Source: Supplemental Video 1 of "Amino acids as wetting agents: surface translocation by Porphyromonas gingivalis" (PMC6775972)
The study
The authors place P. gingivalis, an oral anaerobe historically regarded as non-motile, under soft agar (0.3%) in a sealed anaerobic chamber slide. They film how cells behave between the agar and the coverslip, and compare strains, mutants and other oral bacteria.

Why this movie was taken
It is part of the basic description of strain 381 (fimbriated, no capsule; the caption gives only the species, but the text ties this movie to 381). It shows chains of cells that the authors call pseudofilaments, the word printed in the frame. Single panel, phase contrast, no fluorescent marker or colour. The text places this stage about 24 to 50 h after inoculation; the exact age is not given. Scale bar 10 µm. The printed clock runs from 0 to about 90 s and appears to be hours:minutes:seconds:video frames. The legend gives a 15 ms interval, while a related figure mentions 260 s of tracking, so the real time scale is uncertain.

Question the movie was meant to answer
Do the chains, or the cells within them, change position or shape over the recording, and if so, how?

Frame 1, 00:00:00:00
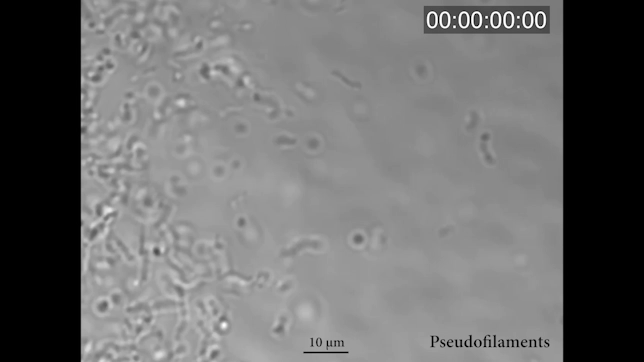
Porphyromonas gingivalis is a short Gram-negative rod that lives without oxygen on peptides, which it frees with secreted proteases called gingipains. It has no flagella. Strain 381 carries FimA and Mfa1 fimbriae, known from other work to mediate adhesion and aggregation, and lacks a capsule that could mask its surface. The species also has the type IX secretion system, which supports gliding in some other Bacteroidetes, though that does not show that it glides.

Here the cells occupy the thin, wet space between soft agar and coverslip. At one side they form a crowded, multilayered community; beyond its ragged edge lie scattered cells and chains, some out of focus and so at other depths. Several chains are about 7–9 µm long, several times the usual cell length, and one beyond the edge has beaded, bent segments. That fits cells joined end to end, probably after dividing without separating, although phase contrast cannot show the septa or what links them.

One frame cannot reveal movement. The test is whether chains travel or bend independently of their neighbours, since drift would carry nearby cells together and Brownian motion would jiggle them without sustained direction. If the clock is real time, 90 s is too short for much growth.

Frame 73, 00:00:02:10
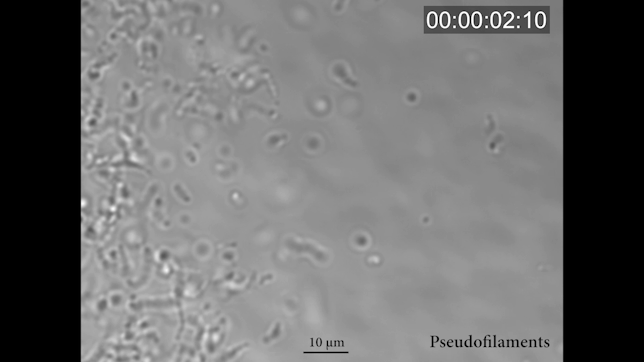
The chains flex and reorient faster than growth could account for, while most stay near where they started, so their shape and angle change more than their position. Beyond the edge, one roughly 9 µm chain swings through about 40° with little net travel. The beaded chain farther out kinks where its segments meet and its lower part swings sideways, then looks shortened, probably because it tilts in depth. This supports the earlier idea of cells joined at flexible junctions. Within the community, one straight chain curls into a hook, while two crossing chains nearby barely move, so some are probably adhered or trapped.

A few single cells wander; one drifts about 6 µm as an out-of-focus neighbour stays put, which argues against uniform flow or stage drift. Thermal jostling in thin fluid, perhaps with local flow, could explain much of this. Active motility remains possible, but the uncertain time scale prevents a rate-based test, and no chain yet shows sustained directed travel.

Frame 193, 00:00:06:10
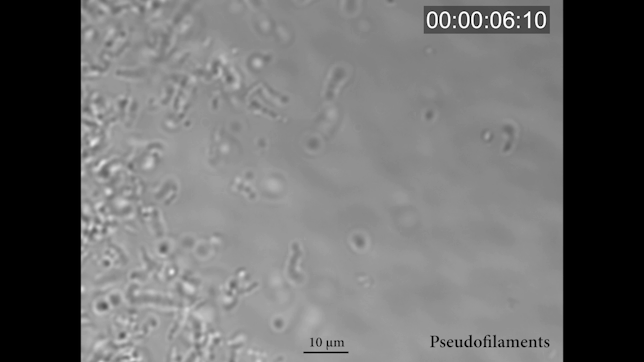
The chains keep bending and turning but barely travel. Beyond the community, the roughly 9 µm chain swings on through about 60–70°, ending nearly perpendicular to its earlier line, while its centre shifts only about 4 µm. It does not turn flat: its outer end stays near one spot as the rest narrows and almost vanishes, so the chain tips nearly end-on, then reopens upright with a hooked end. The apparent angle therefore includes a swing through depth. The chain nearer the top turns by a similar amount and looks longer as a blurred segment appears below it, probably because it has changed tilt.

Bending is reversible: at the community's edge, one chain extends, curls into a loop, then opens again. That fits compliant cell-to-cell links, possibly bent by thermal or local flow forces, though active bending is not excluded. The crossed chains stay in place, as do two out-of-focus cells nearby, so drift cannot explain the turning; the stationary ones are probably adhered or trapped.

The beaded chain's two parts now look separate, by about 4 µm, yet stay close together. They may be linked out of focus or never have been joined, so that chain is weaker evidence for a flexible junction than I suggested.

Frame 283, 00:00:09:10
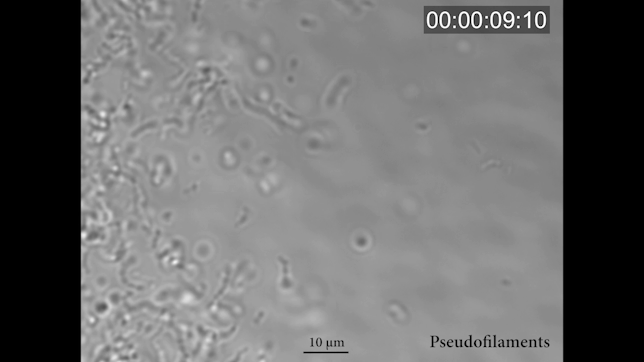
The chains mostly stay put, and their swings now reverse, as expected from random forcing and not steered travel. Beyond the edge, the roughly 9 µm chain leans one way, kinks, straightens partly and swings back, its centre ending only about 2–3 µm away; the chain nearer the top turns upright and tilts back in place. A defocused cell between these chains and the open area barely moves, so the whole field is not drifting.

The largest change is at the community's edge, where folded chains open into a line reaching more than 15 µm outward. Because this follows repeated bending, unfolding of existing cells is likelier than growth or gliding, though overlapping chains could exaggerate the length.

The crossed chains I called trapped now undulate and lose their clear crossing, so they are not rigidly held. The farther beaded chain's parts briefly align in a thin curve before fading into separate pieces, leaving their connection unresolved. Thermal or local flow forces on flexible chains could explain this, but nothing in the frames reports either force; active bending is not excluded.

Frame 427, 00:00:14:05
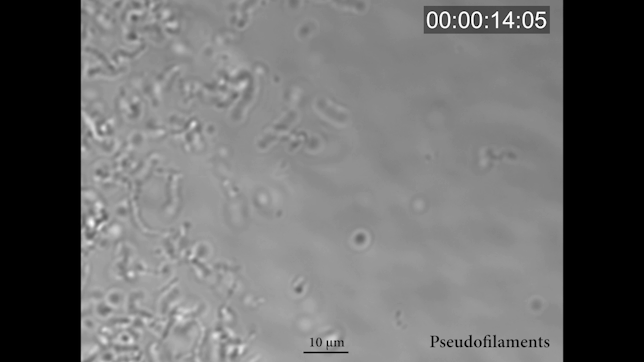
The chains are still folding and turning in place, and one now looks tethered. In the community, a curved chain about 15 µm long keeps its inner end in nearly the same spot while the rest swings into an elbow. That fits a chain held at one end, by adhesion or entanglement, and jostled along its free length.

Beyond the edge, the chain nearer the top turns through roughly 80–90° as its centre shifts only about 5 µm. The lower one bends, hooks and shrinks to a compact spot, probably by tipping end-on, since cells cannot shorten this way. A round, defocused cell in the open area stays fixed, so the field is not drifting.

The long line I described at the edge comes apart into separately turning pieces, so it was probably overlapping chains, not one unfolded chain. In contrast, the far beaded chain's parts repeatedly realign, modestly favouring a flexible link. Passive jostling could do all this, but nothing here separates it from active bending.

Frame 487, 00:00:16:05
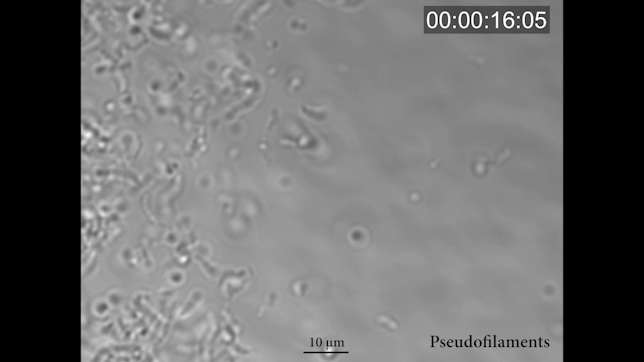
The chains keep folding and turning around nearly fixed positions, and the tethering I proposed in the community holds up. The elbowed chain's inner stretch scarcely moves while its outer arm sways and partly fades out of focus. A neighbouring chain bends and swings across the elbow, briefly making a Y. That makes entanglement as plausible as adhesion, though the two may only overlap in depth.

Beyond the edge, one roughly 11 µm chain turns about 35–40° to nearly upright. It briefly makes a tent shape with the chain beside it, then the two part, so they were probably only touching or overlapping. The chain just above curls and looks shorter, again probably from tilt.

The far beaded chain's parts separate in view, then realign within a few micrometres, slightly strengthening the case for a flexible link. Single cells shift by different amounts while the round defocused cell stays put. No chain shows sustained directed travel, so active propulsion need not be invoked, although it has not been tested.

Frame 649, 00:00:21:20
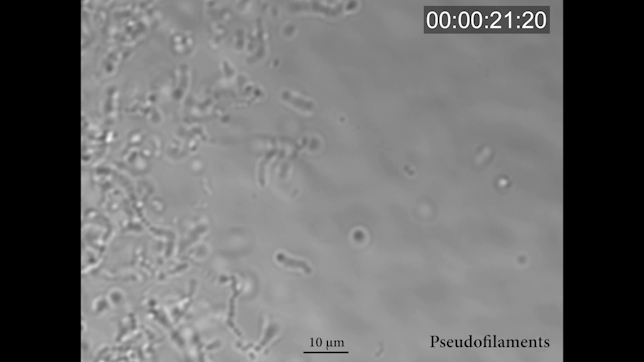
The chains keep bending around fixed points, and one now shows its construction. As the tethered community chain's outer arm comes into focus, it becomes a row of beads roughly 1–1.5 µm apart, about the size of a short rod, which is stronger evidence for cells joined end to end. Its inner end still holds. The visible line now runs about 25 µm, so my 15 µm estimate probably missed a defocused arm, though the neighbouring chain may be overlapping it.

Beyond the edge, a compact, defocused chain reappears as an arch, curls into a C, then opens to about 8 µm while its centre shifts only about 5 µm. The recovered length fits tilt and bending, not a change in cell size.

The far beaded chain's parts meet, then end about 7 µm apart, weakening the link I favoured. The round defocused cell stays fixed, so this is not field drift. Passive jostling could produce these motions, but active bending remains untested.

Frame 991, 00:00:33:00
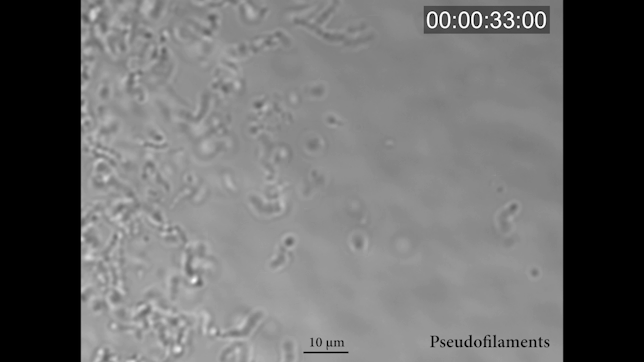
The chains go on swinging about held points, and the tethered community chain now looks like two chains. While its inner end stays put, its middle resolves into two strands running side by side with staggered ends before they undulate and break up into beads again. The 25 µm line I described was therefore probably neighbouring chains lying together, although focus halos could mimic some of the doubling.

Lower at the edge, a beaded chain topples from upright to nearly flat, apparently pivoting near its outer end. This turn is progressive, so local flow or tension from entangled neighbours may add to thermal jostling. Beyond the edge, the compact chain arches, turns past upright and shifts only about 3–4 µm. At the upper margin, several chains now extend past where the edge first lay, which could be release, unfolding or entry into focus.

The far chain now reads as two bodies. The lower one drifts roughly 8 µm and opens into an S of several beads; the shorter upper one follows, tipping end-on at times, always with a clear gap of several micrometres. Independent turning across that gap argues against a link. The stationary round cell rules out stage drift but, if adhered, not flow.

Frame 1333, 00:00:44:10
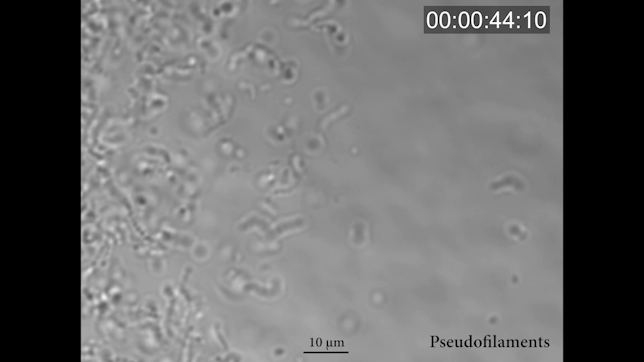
Some chains now drift as well as flex. Beyond the edge, the compact chain bends, dims briefly and moves about 9 µm along the community margin. The longer far chain moves about 7 µm in roughly the opposite direction, so stage drift or uniform flow cannot explain both. Unattached bodies in this field typically wander 8–9 µm over the same span, so neither shift needs steering. A freely diffusing rigid chain should go only 2–4 µm if the clock is real time, or up to about 6 µm if the recording lasted 260 s, so the time scale decides whether anything must be added to thermal motion.

Just above the compact chain, a folded chain opens into a roughly 14 µm zigzag. Its fairly straight arms keep meeting at bends as their angles change, which fits stiff cells joined at flexible junctions, though two touching chains could look similar.

The round reference cell in the open area now alternates between round and oblong without moving away, so it is probably a rod tilting on an attachment. The two far bodies settle their own question: the short one passes alongside the long one, lines up end to end with it below, then moves off. They are separate chains that meet briefly, not one flexible chain.

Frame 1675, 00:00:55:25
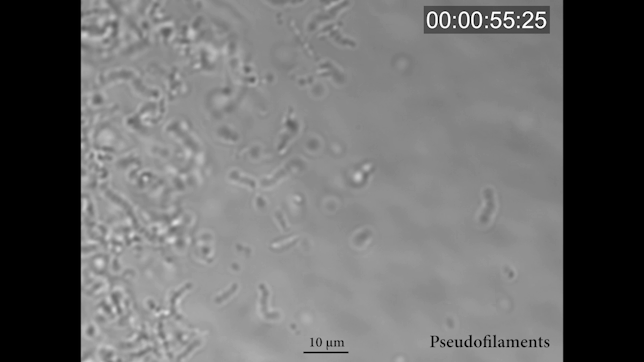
The chains still bend and turn, and the drift I saw in the compact chain beyond the edge does not continue. That chain straightens, shrinks to a ring-like spot, probably by tipping end-on, then reopens as an L about 8 µm long, ending only about 4 µm away. A run that stalls like this fits random wandering better than directed travel.

The zigzag chain folds, fades and ends as two short angled pieces; whether it separated or its joint left focus is unclear. Nearer the top, another chain repeatedly hooks and branches around nearly the same spot, probably adhered or entangled with a neighbour.

The tethered community strand keeps its inner position. The oblong defocused cell turns through several angles in place, strengthening the case for attachment. The far chain, apparently free, fades and returns, turning nearly upright and shifting about 7 µm. Random jostling plus local adhesion fits what is seen here, but active bending is not excluded.

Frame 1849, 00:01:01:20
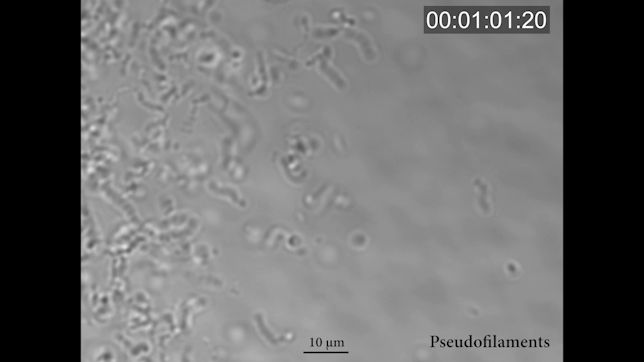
The chains keep bending around nearly fixed points, and one in the community shows this clearly. Its arch folds into a hook and a neighbouring arm swings to form a Y, yet their meeting point shifts only a few micrometres. That fits local adhesion, entanglement or a flexible joint, though overlap could make the Y. Beside it, a beaded chain about 6 µm long comes into focus, bends and thins to a dotted row, again consistent with short cells joined end to end.

Beyond the edge, a compact chain opens into a V, then short, nearly parallel arms, while shifting about 8–9 µm toward the community. The L-shaped chain keeps its bend as it drifts about 6 µm along the margin, and the far chain hooks and straightens almost in place. Such unequal motion rules out a uniform current; local flow plus jostling is plausible, and active motion is not excluded. Meanwhile, the oblong defocused cell pivots and turns round in place, supporting attachment.

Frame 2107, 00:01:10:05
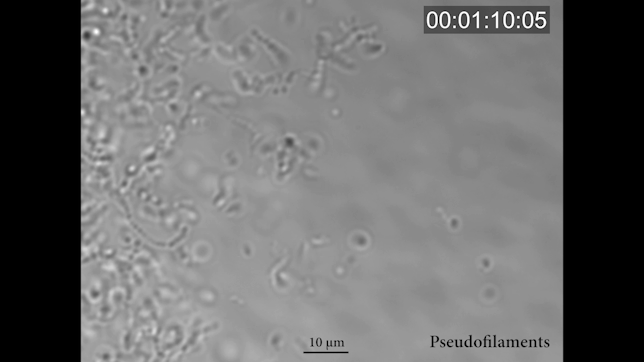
The chains keep flexing around held points, and the clearest now reads as a single strand. In the community, the strand sharpens into a smooth U of beads, 23–30 µm long depending on how much of its outer arm is in focus. Its inner end and lowest point hold for several seconds while the arm sways. Bending spread over many beads fits numerous slightly flexible cell-to-cell joints. If this is the tethered chain, I was probably too quick to split its 25 µm line into two neighbours.

Nearer the top, arms swing around one junction, briefly align in a long zigzag, then splay into a star. End-to-end division does not make branches, so several chains are probably entangled, adhering or overlapping there.

The far chain arches, turns upright and tips nearly end-on while drifting about 8 µm toward the community. The oblong cell only pivots, so the whole field is not drifting. Nothing here requires propulsion, but passive and active bending cannot be told apart from these frames.

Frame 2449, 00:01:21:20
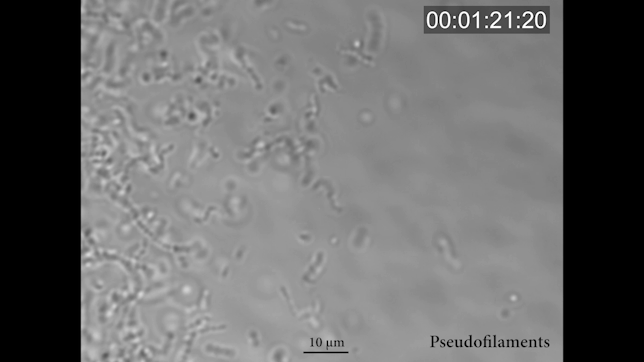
The chains still bend and swing, and the beaded community chain again acts as one flexible strand held at its inner end. Its U opens into a shallow outward curve within a few seconds and then holds nearly that shape while the inner end stays put. A neighbouring chain, or several overlapping ones, rounds into a loop about 15 µm across and then collapses into tight zigzags. Reversible folding like this fits many compliant cell-to-cell joints.

The star nearer the top comes apart into separately turning pieces scattered over more than 10 µm. This supports contact or overlap of several chains, and weakens lasting adhesion or true branching.

Beyond the edge, a blurred straight chain kinks, hooks and opens into a wave as it drifts about 6–7 µm outward. The far chain tips back from end-on to about 8 µm long and shifts a similar distance, while the oblong cell only pivots. The shifts are therefore not stage drift. They are no larger than the usual random wandering of free bodies here, though this does not show what drives it.

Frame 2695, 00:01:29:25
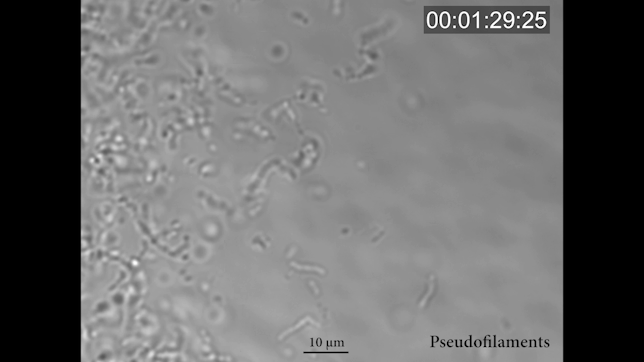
The chains end the recording as they began, bending and turning far more than most of them travel. In the community, the beaded strand keeps its inner end and most of its length in place while its outer end curls into a hook, so the free end again moves most. At the edge, the overlapping chains form a tent, then part into a V and an arch beside a compact loop. These changing meetings fit brief contact or overlap better than branching. Farther down, one straight chain folds at a single elbow, as a flexible joint would allow.

The clearest event is in the open area. A beaded chain that has wandered outward reaches the oblong cell that had only pivoted in place until now, and the two overlap for about three seconds of the clock. Then a short dark rod appears at the chain's far end and moves off, ending about 4–6 µm from the cell's old position. The cell probably came off its attachment, perhaps dislodged by the chain, although the overlap makes its identity less than certain.

The far chain tips toward end-on, lies nearly flat, then stands upright, shifting about 10 µm, mostly along the margin. A second defocused cell near the community's edge stays put, so the field has not drifted. Jostling and tethering fit these movements; active motion is neither shown nor excluded.

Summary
*P. gingivalis* lacks flagella, yet its chains changed shape and angle throughout. The chains look like short rods joined end to end at flexible junctions, most clearly when a community strand resolved into beads 1–1.5 µm apart (21:20, 1:10:05). Division without separation would produce this, though phase contrast cannot show septa or linking material.

From 02:10 the chains bent reversibly, far faster than growth allows. From about 14:05 a community strand swung at its free end while its inner end seemed held, probably by adhesion or entanglement. Chains repeatedly met and parted, as in the star at 1:10:05 that broke up by 1:21:20. The far "beaded chain" was also a meeting: between 33:00 and 44:10 its short part passed the long part and moved off.

Some chains drifted, unequally and sometimes in opposite directions. The stage was steady: a defocused cell near the edge stayed within about 1 µm to the end. Nor is a shared current the main driver, because separate bodies beyond the margin did not move together.

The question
Chains clearly change shape: they bend, hook and reopen (02:10–06:10, 21:20, 1:10:05–1:21:20) and fold at elbows (1:29:25). Some apparent turning and shortening is tilt in depth, as in the 60–70° turn before 06:10. Position changes unevenly: some chains pivot nearly in place, while others shift 6–10 µm between notes. Within chains, beads change angle relative to one another, but I cannot tell whether cells move along or swap places.

The travel is random, not steered: tracked bodies' squared displacement grew roughly in proportion to time, and successive steps were unrelated. Steady travel of 2 µm/s would have shown; below about 1 µm/s it could be hidden.

The cause is not settled. The film holds only 300 distinct pictures, each shown for nine video frames, so its clock is playback time. If they span 260 s, small bodies spread about as fast as Brownian motion predicts and chains perhaps twice as fast; over 90 s, both exceed it several-fold. In Supplemental Video 9, chains of the Δ*fimC* mutant, lacking a minor component of the long fimbriae (PMC4335976), nearly hold their shapes for more than 30 s of clock, whereas these lose most of theirs within a second. So chain form alone does not bring this motion, but the mutant chains may simply be stuck. The beads in Video 5 do not even jiggle, so they are probably stuck too and say little about currents; the antibiotic-treated colony is dense and older.

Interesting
1. *The far chain's net travel.* It ended about 36 µm from its start, mostly along the margin, with a reversal between 33:00 and 44:10. Its own wandering predicts about 20 µm, so this is long but possible for a random walk; a rigid passive chain should go about 8 µm in 90 s or 13 µm in 260 s. Confidence is moderate. Test: track it beside free beads and killed chains with known frame times.

2. *A held cell that seems to come loose.* One cell tilted and pivoted in place for about 85 s of clock. A beaded chain reached it at about 1:24:25, and by 1:28:20 a short rod was moving away. The chain may have dislodged it, or the timing may be chance. Confidence is low to moderate. Test: score many held cells for release with and without chain contact.

3. *More chains beyond the upper margin.* Coverage there rose from about 15% to 25% during the first half and stayed near that level, while the community and the open area did not change steadily. The community may be releasing or extending chains, or they may have entered focus. Confidence is moderate for the rise, low for the cause. Test: count chains in repeated z-stacks, comparing fimbrial mutants.

